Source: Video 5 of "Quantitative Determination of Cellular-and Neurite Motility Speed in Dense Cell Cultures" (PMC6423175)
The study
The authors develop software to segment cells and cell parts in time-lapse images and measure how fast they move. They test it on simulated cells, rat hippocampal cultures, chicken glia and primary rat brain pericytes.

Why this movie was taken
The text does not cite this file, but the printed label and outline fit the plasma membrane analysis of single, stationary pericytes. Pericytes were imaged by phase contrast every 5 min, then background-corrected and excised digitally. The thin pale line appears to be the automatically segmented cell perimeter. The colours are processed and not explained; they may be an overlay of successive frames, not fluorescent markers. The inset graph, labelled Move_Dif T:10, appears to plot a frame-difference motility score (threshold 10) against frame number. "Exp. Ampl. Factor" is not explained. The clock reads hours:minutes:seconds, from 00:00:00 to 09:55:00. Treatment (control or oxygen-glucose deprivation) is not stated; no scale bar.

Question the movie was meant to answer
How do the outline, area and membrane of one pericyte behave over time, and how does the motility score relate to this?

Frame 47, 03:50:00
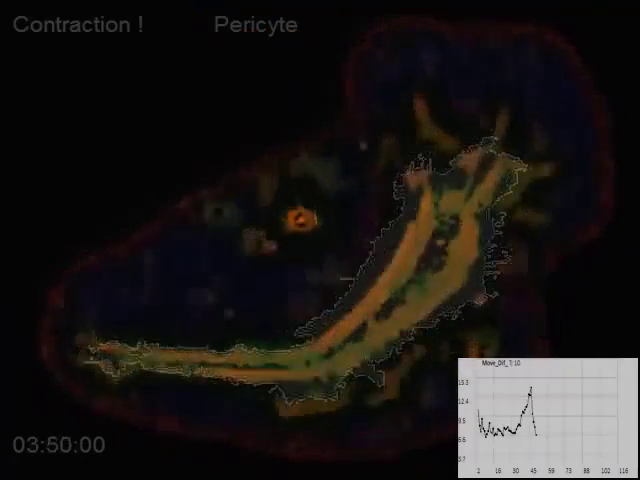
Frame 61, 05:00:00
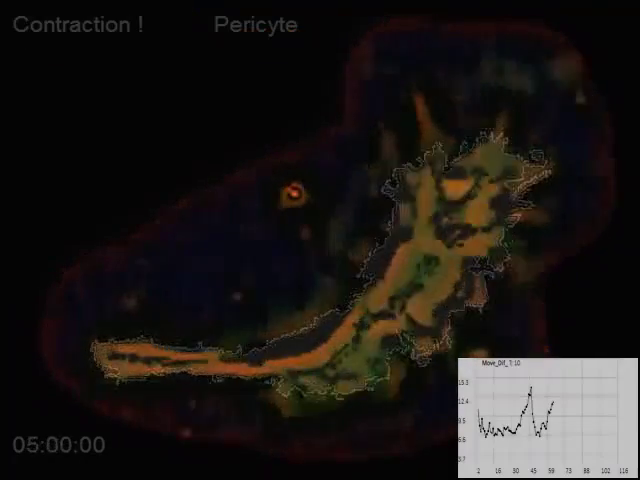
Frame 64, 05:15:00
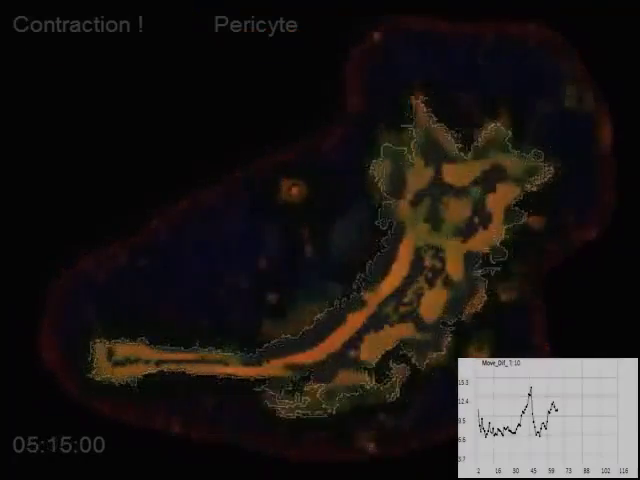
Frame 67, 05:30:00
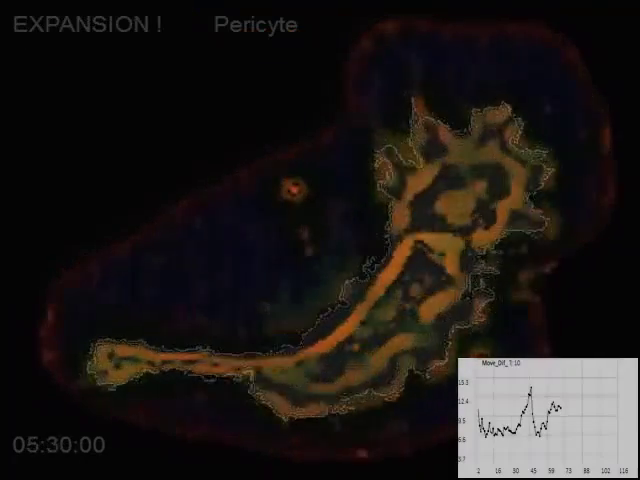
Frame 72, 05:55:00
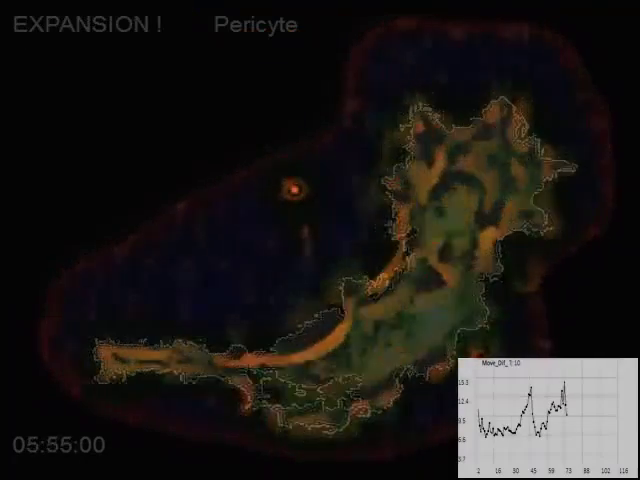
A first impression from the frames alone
The narrowed pericyte stays bent, which implies a third anchor at the bend. Seen: in both contractions the body narrows to a cord or band, yet the cell keeps a clear bend where body meets process. A patchy lobe of the lower flank persists on the outer side of that bend (about 03:50-05:00 and again 08:30-09:00). Established mechanics: a slack-free contractile strip held only at its two ends should straighten toward the line joining them. Inference: the notes' two-end anchoring is not enough. Adhesions under the lower-flank lobe or along the bend probably carry load. The same lobe is later where the lower flank respreads (05:15-05:30 and 08:45-09:00), so it may also be a regrowth base.

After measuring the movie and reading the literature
Contracting pericyte stays bent; extra anchor not shown
One cultured brain pericyte kept its banana-shaped bend in both of its two sudden narrowings, so being held only at its two tips does not explain its shape, but the movie cannot show whether a patch at the bend is a third anchor.

The deciding tests, adhesion labelling, traction imaging and removing the lobe, cannot be run on this movie, and the main lobe never disappeared to give a natural test. What holds the bend is therefore untested.

What is seen is narrow but solid. In 2 of 2 contractions of 1 cell, a cultured rat brain pericyte narrowed and stayed bent. Body width fell from about 136 to 83 px, then to 104 px in the second contraction, while the interior angle stayed around 114-124°. At the first collapse the edge facing the chord receded by about 20 px at mid-flank and body, and by 3 px at the bend. A taut strip held only at its tips should have moved toward the chord instead.

Some measurements point the other way. Compared with the first hours, the bow fell from 95 to 83 px by one path setting, though not by another, and the bend edge shifted 6-14 px toward the chord. So slight straightening over hours is possible; collapse on to the chord did not occur.

The first reader was therefore fair to say that two end anchors are not enough, but the premise is weak. The upper end let go and retreated, and the left tip slid by up to about 17 px, so a slack-free strip with fixed ends was not the starting point.

The positive claim, a third anchor under the lobe, is possible but not selected. For it, the lobe lay outside the bend in both contractions and the bend moved least. Against it, at x=270 the cord sat at the same height with 19 or 48 px of tissue beneath. The lobe's texture changed in contraction 1, but so did that of the process (0.42 and 0.40), so this does not discriminate. Bend angle was only weakly related to lobe area, and the stronger depth correlation is partly circular.

I prefer attachment or drag along the whole process and bend, at about 55%. Bundles with many adhesions along their length are known in fly follicle cells, concave contractile arcs are ordinary, and dividing cells respread into an old footprint along retained attachments.

The authors' Figure 8G shows what appears to be the same cell bent while contracted, and the text calls its shape largely constant, without discussing the bend or anchoring. No other supplied movie contains a pericyte.

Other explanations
1. Discrete load-bearing anchor under the lobe or bend (the finding), 25%. For: its place, its presence in 2 of 2 contractions, and least movement at the bend. Against: cord height at x=270 did not depend on tissue below it, and the lobe's texture changed in contraction 1. Untested: load, adhesion, lobe removal.

2. Stiff or slack curved cell, little tension along the process, 15%. For: little change in path/chord; contraction mainly across the width; the ends are not fixed, since the top edge retreats from about y=95-103 to 129-149 and the left tip from about x=80 to 97, so the 'slack-free, two fixed ends' premise is doubtful. Against: the narrow cord looks taut, which was not measured.

3. Display artefact, under 5%. Remnants, halo and fill affect the outline, but the bend lies in the bright cord and also shows in the authors' grey-scale insets in Figure 8G.

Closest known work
Nearest: PMC8610420 (opened in passages): stress fibres with adhesions along their length. Same: distributed attachment of a contractile bundle. Differs: migrating fly follicle epithelium.

PMC8391736 (opened in passages): concave actin arcs between adhesion sites, set by line tension and surface tension. Same: curved contractile edges are ordinary. Differs: U2OS cells on micropatterns.

PMC7614879 (opened in passages): retraction fibres and retained adhesions guide respreading into the old footprint. Differs: dividing cells.

PMC10165398 (opened in passages): rounding interphase cells leave retraction fibres. Differs: enzyme-triggered full rounding.

PMC10693527 (opened in passages): cultured pericyte shapes and contraction; no bend or anchor in the passages seen.

PMC6423175 (source, opened): same cell outlined bent and contracted, without bend analysis.

PMC12202568 and PMC8417582 (pericyte contraction): search listing only, not opened.

Left as new: only the measurement that one pericyte's bend outlasts two spontaneous contractions.

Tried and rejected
The first segmentation cut off the lobe below y=395 and was redone. One script failed on an empty column. The fitted-line vertex of a check fell outside the cord and was not used as bend position; left-tip values in a check, and those near x=42 in a check, were rejected because the mask broke up or jumped. The ridge path can switch strands, so I lean on fixed-profile edges. The lobe is not simply the same kind of static remnant as the spikes: contraction-to-contraction correlation -0.36 against 0.97. My first draft used the lobe's low texture correlation as evidence against an anchor; the process gave the same value, so I have weakened that. It also said the lobe was absent near the bend; at x=270 tissue thinned to 19 px, and at x=290-340 it never vanished, so that claim is withdrawn. The lobe-depth correlation is partly circular. Searches for tension pinning gave little of direct use.

